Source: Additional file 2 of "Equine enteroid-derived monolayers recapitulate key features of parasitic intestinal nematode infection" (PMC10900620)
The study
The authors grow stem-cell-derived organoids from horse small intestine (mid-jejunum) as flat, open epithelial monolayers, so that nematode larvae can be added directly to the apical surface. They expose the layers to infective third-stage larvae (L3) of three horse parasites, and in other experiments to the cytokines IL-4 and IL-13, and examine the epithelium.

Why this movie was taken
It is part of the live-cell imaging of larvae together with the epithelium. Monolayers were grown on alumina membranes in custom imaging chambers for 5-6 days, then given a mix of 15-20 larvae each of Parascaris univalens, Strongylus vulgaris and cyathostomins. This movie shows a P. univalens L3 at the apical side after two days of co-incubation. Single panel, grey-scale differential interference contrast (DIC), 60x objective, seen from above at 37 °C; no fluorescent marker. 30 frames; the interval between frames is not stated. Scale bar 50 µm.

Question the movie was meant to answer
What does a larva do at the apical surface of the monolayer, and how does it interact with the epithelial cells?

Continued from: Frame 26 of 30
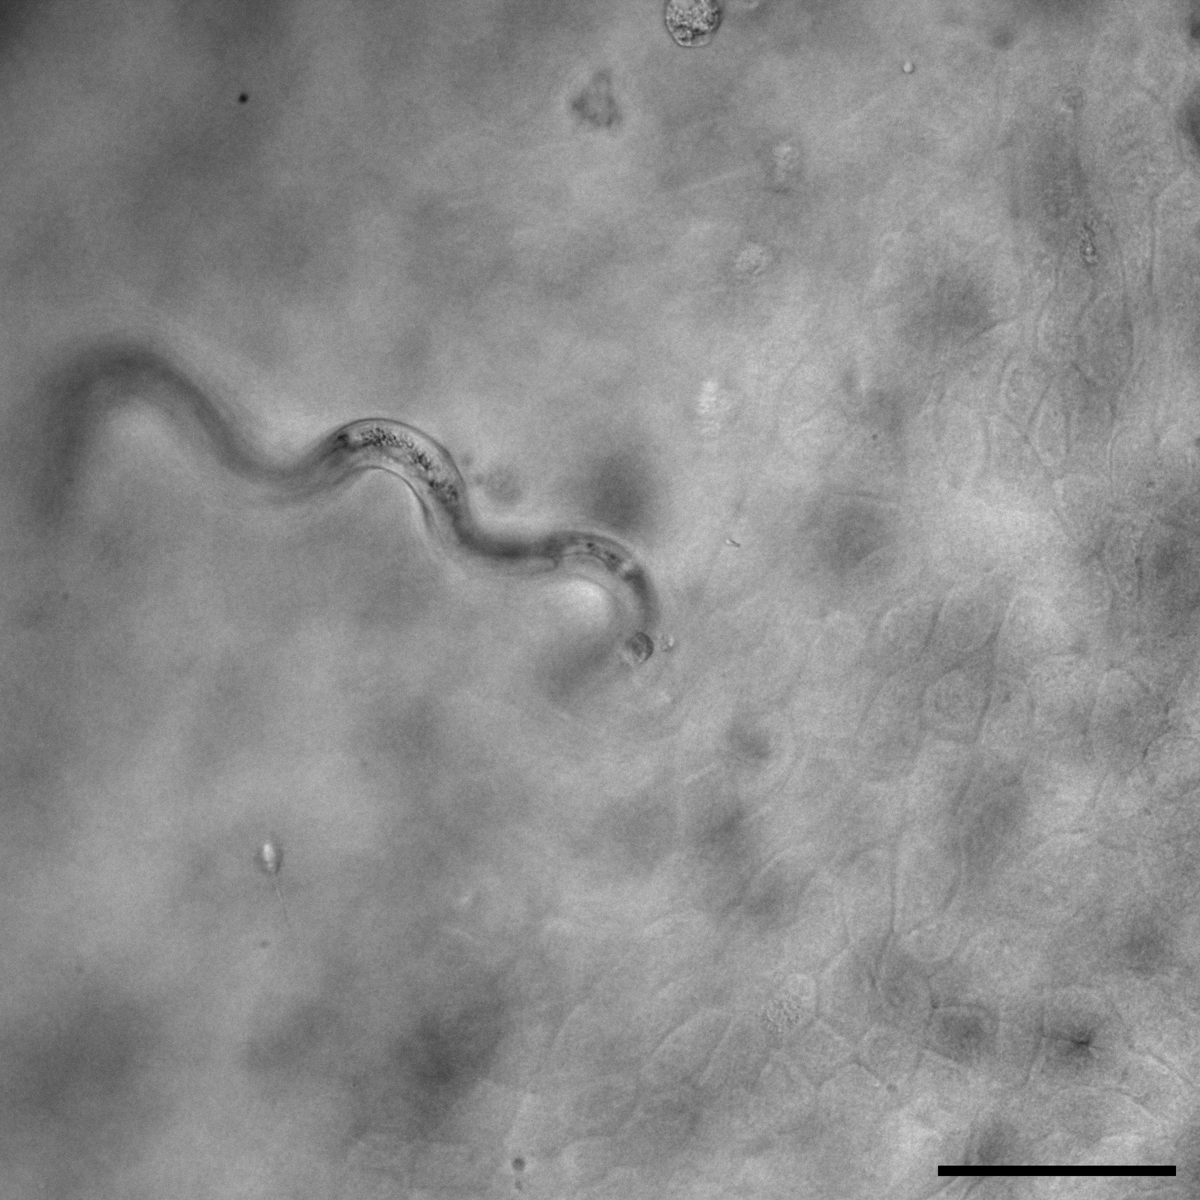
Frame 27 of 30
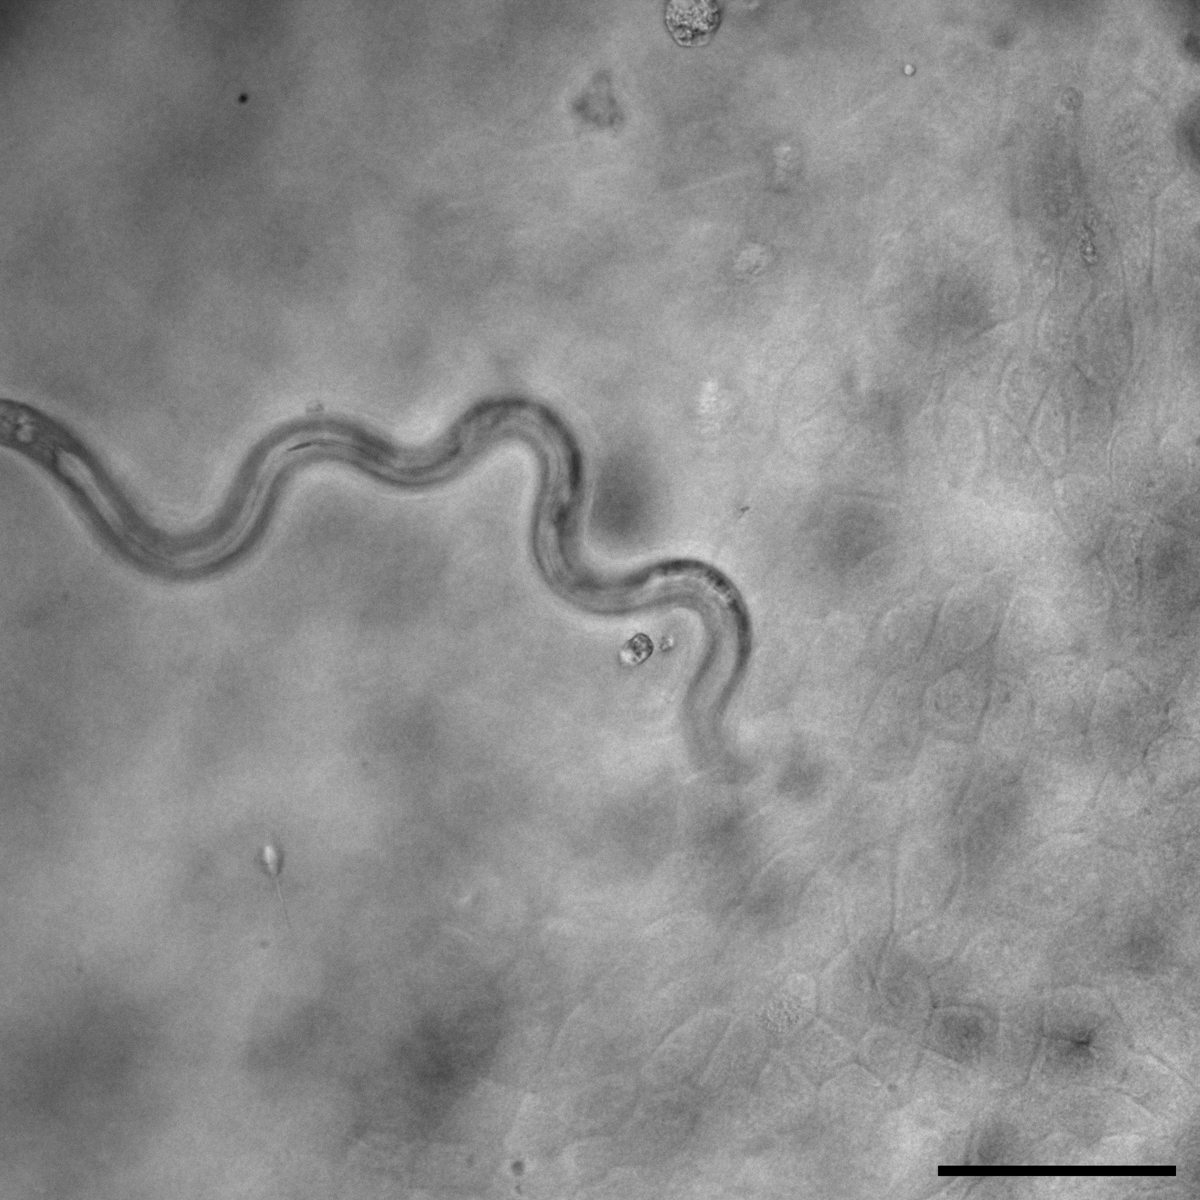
The larva unfurls into a long, nearly flat train of about six alternating bends, as expected when dorsal and ventral muscles shorten in turn along the body with its bending plane lying parallel to the sheet. Its ends spread from about 115 µm to at least 170 µm apart. One end moves roughly 40 µm toward the epithelial margin while the blunt end slips just out of view the other way, so this is extension, not travel.

The body has probably also rolled. The sharply resolved granules give way to fine lengthwise lines, perhaps gut walls or lumen, with dark material along one side. The granule boundary behind the blunt end cannot be found from this side, so this posture does not test the landmark, and polarity stays open.

The small granular body is uncovered in the same place, while a loose speck nearby shifts about 7 µm and the blurred loose cell about 12 µm, toward the epithelium like the extending end beside it. This is consistent with stirring or a push. Epithelial borders beside the blurred far end hold, with no visible entry.

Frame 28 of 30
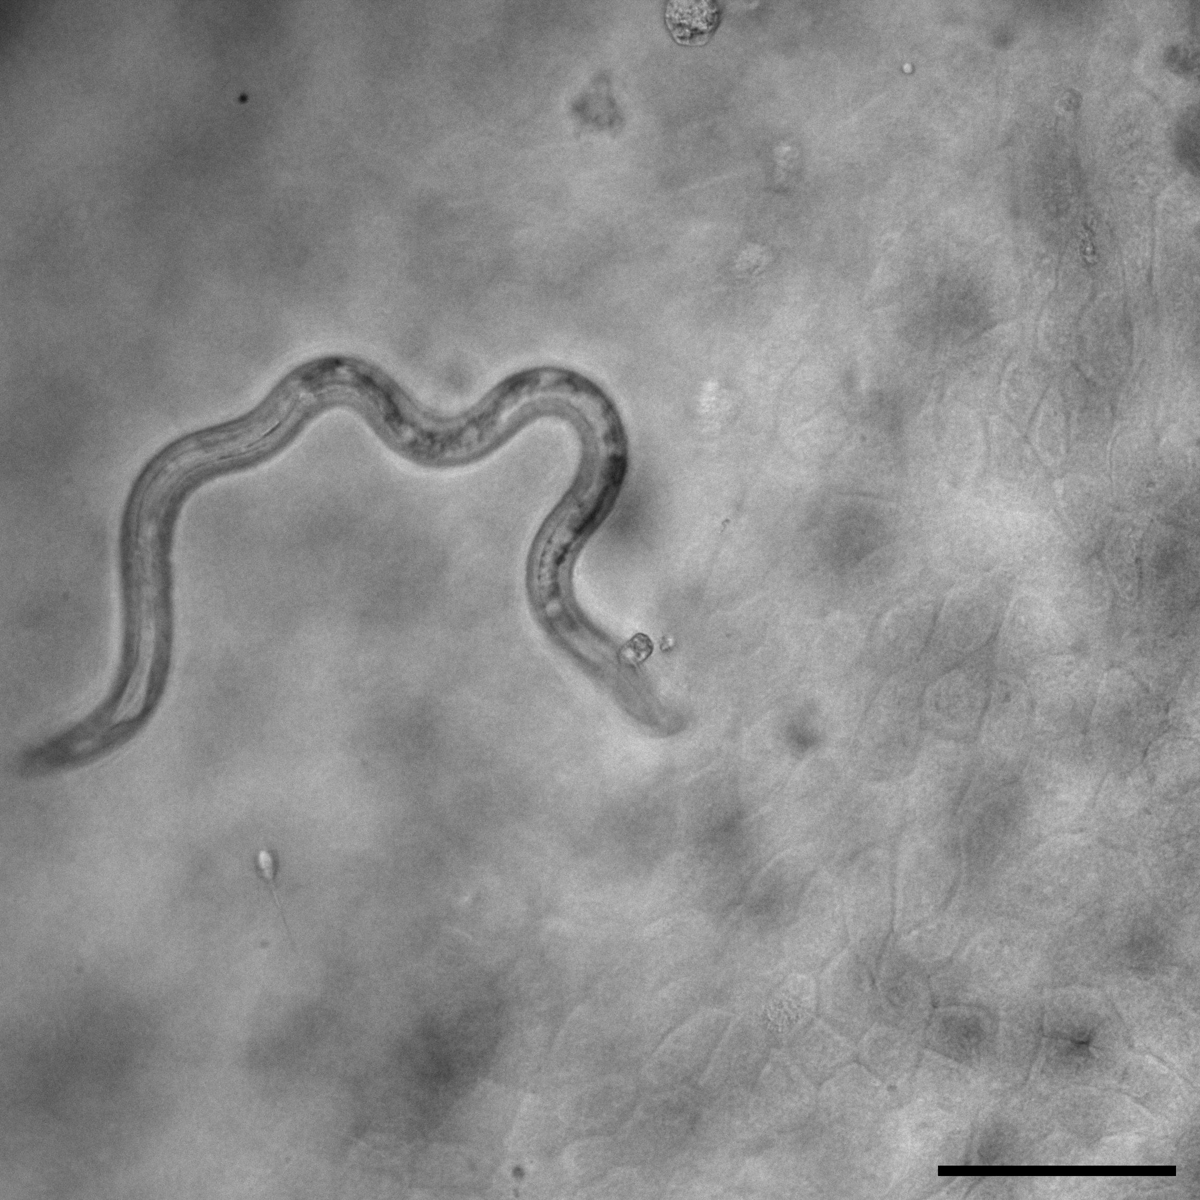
The larva holds its middle nearly still while its two ends swing. A short dark line along the body axis, probably part of the gut lumen, appears in both frames and shifts only about 6 µm. The blunt end bends back into view, its forward stretch sweeping roughly 70 µm sideways, while the opposite tip retracts about 15 µm from the epithelial side. Longitudinal muscle is probably re-curving the ends around an almost fixed mid-body, so there is no travel.

Dark granules, probably intestinal stores, return to sharp view, consistent with a roll back. They begin just behind the dark line, about 115 µm from the blunt tip, close to the earlier 110 µm, and run to within roughly 35 µm of the opposite tip. The landmark is therefore stable, and a pharynx–intestine junction with a short clear tail at the other end is plausible, though no mouth is resolved.

The far stretch now overlaps the small granular body without moving it. The body is sharp and the worm blurred, so they probably lie at different heights. Visible epithelial borders persist, with no entry.

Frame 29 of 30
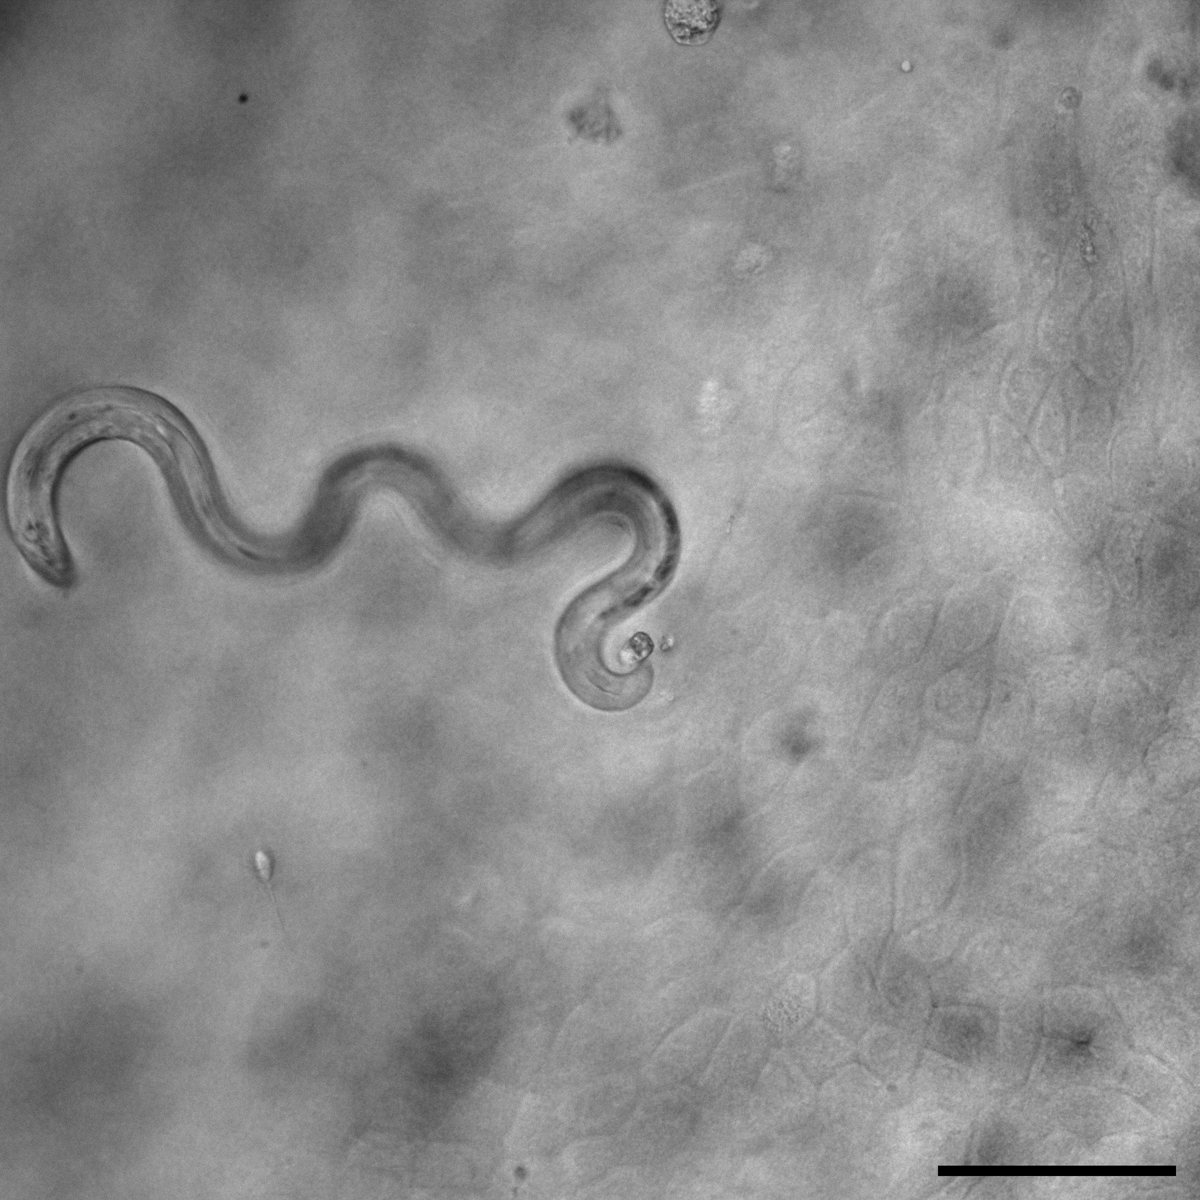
The larva re-curls both ends while its middle sweeps sideways and partly leaves the focal plane, probably because opposing longitudinal muscles exchange contraction as the body rolls. The end with the partition hooks over, its tip moving about 40 µm. The dark axial line reappears about 25 µm to the side but still roughly 100 µm along the body from that tip, which supports it as an internal structure, probably gut lumen. The ends draw slightly closer, so the worm is bunching, not travelling.

The opposite end wraps around the small granular body again, as in frame 21, and it shifts less than 1 µm. Both are now sharp, so they lie at similar heights. The repeat makes a contact response more plausible, but a worm thrashing in one place could do it by chance. The curled end is clear for roughly 35 µm beyond the last granules, as a tail would be, so the curl is probably not mouth probing.

The end I called blunt now tapers to a small point, so its shape cannot identify head or tail. Visible epithelial borders persist, with no entry.

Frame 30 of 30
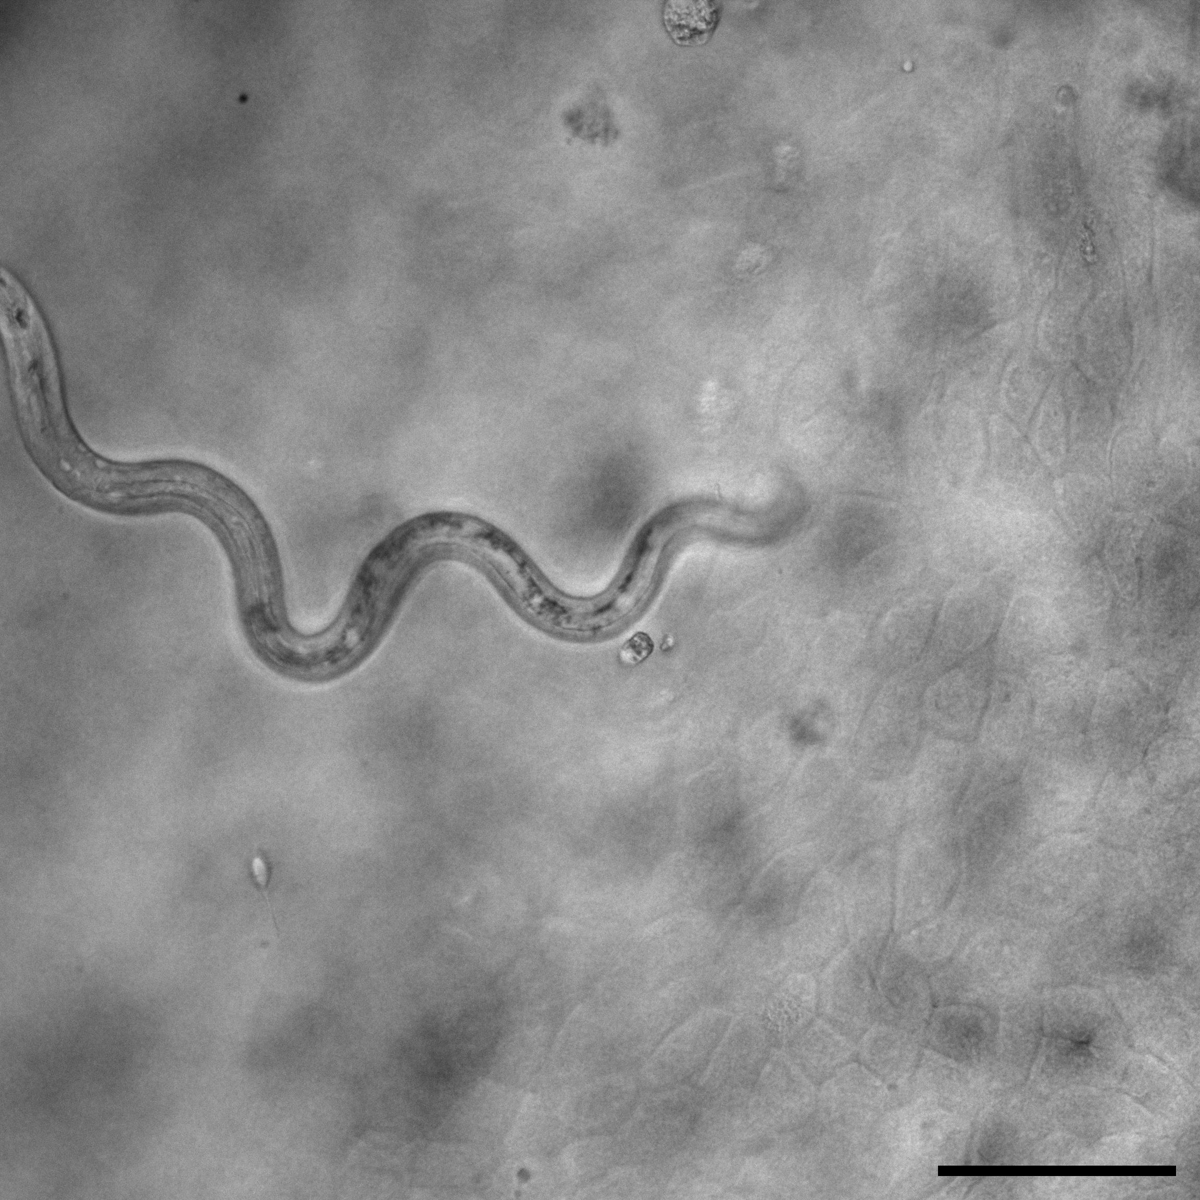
The larva ends the movie by releasing both curls and extending into a nearly flat wave, probably because the shortened muscles relax while opposing muscles contract in turn along the body. Its ends go from about 120 to at least 175 µm apart, moving in opposite directions, so this is extension rather than clear travel.

The hook opens off the small granular body, which shifts less than 1 µm; any hold was too weak to tear it away. Granules again start abruptly, about 100 µm from where the body meets the edge of view, behind a clear stretch with lengthwise lines. At roughly two-fifths of the visible length, this could be a long larval pharynx and favours that end as the head, but no mouth is resolved.

The opposite end blurs at the epithelial margin, where nearby borders persist. Across the frames examined, this larva moves vigorously at the apical side without visible entry or disruption. Brief contact, barrier leakage and events beneath it remain undetermined.

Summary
A *Parascaris* L3, about 260 µm long, lies at the apical side of a horse jejunal epithelium. Longitudinal muscle bends its pressurised, cuticle-covered body, and dorsal and ventral muscle probably contract in turn. Because the frame interval is not stated, times are frame numbers and speeds cannot be given.

After two days of co-incubation the larva is still vigorous. It is looped in frame 1, coils and reverses its bends in frames 5–8, and forms a regular wave by frame 12. It then alternates end-curling with extension: curls in frames 14–15, 21 and 29, long waves in frames 22, 27 and 30. Frames 17–20 are best explained by rolling and arching out of the sheet's plane. The ends spread and regather without clear sustained travel, probably because the larva finds little to push against.

The larva displaces or stirs a vacuolated, probably shed cell: in steps over frames 1–14, and again in frames 20–22, when the cell is probably swept about 20 µm toward the epithelium and out of focus. A smaller granular body hardly moves. Where epithelial borders can be seen, they persist to frame 30.

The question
The movie answers the question partly. It clearly shows a live larva that bends, coils and reorients repeatedly at the apical side (frames 5–30) without steady crawling. Its blurred end passes over or beside epithelial cells in frames 11–13, 16 and 20 and withdraws in frames 14, 17 and 21; the cell borders beneath reappear and then change no more than borders the larva never crossed. No entry, lasting attachment or gross disruption is seen. The clearest contact is with a probably shed cell (frame 12), not the sheet itself. Much of the larva lies where borders are out of focus, and DIC cannot report touch, junction sealing or signalling, so this one larva cannot rule out brief probing, leakage or invasion elsewhere.

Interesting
First, dark granules start abruptly about 100–115 µm behind one end and stop about 30–40 µm short of the other (frames 14, 16, 23, 28, 29). This fits a long pharynx, an intestine that still holds stores after two days, and a short tail; in *Ascaris suum* L3 the midgut cells contain glycogen and lipid (PMC11735674). I am confident of the landmark and fairly confident that the blunt end is the head, although no mouth is resolved. Pharyngeal muscle and lipid stains, repeated over days, would test both.

Second, the small granular body creeps only about 3 µm over the movie, although the probable head hooks beside it in frame 17 and the probable tail curls around it in frames 21 and 29. Mucus or residual adhesion may hold it; I am moderately confident that it is anchored. Because both ends come to it, chance or a general touch response is likelier than feeding or mouth probing. Many encounters compared with chance would decide.

Third, this larva carries no cells along with it for long, whereas in the companion movie a *S. vulgaris* L3 keeps clumps of cells beside one stretch of its body while it coils and straightens. Surface coats, or simply different places in the culture, could explain the contrast, and one larva of each species cannot show a species difference. Counting attached cells on many larvae, with lectin staining of their surfaces, would test it.

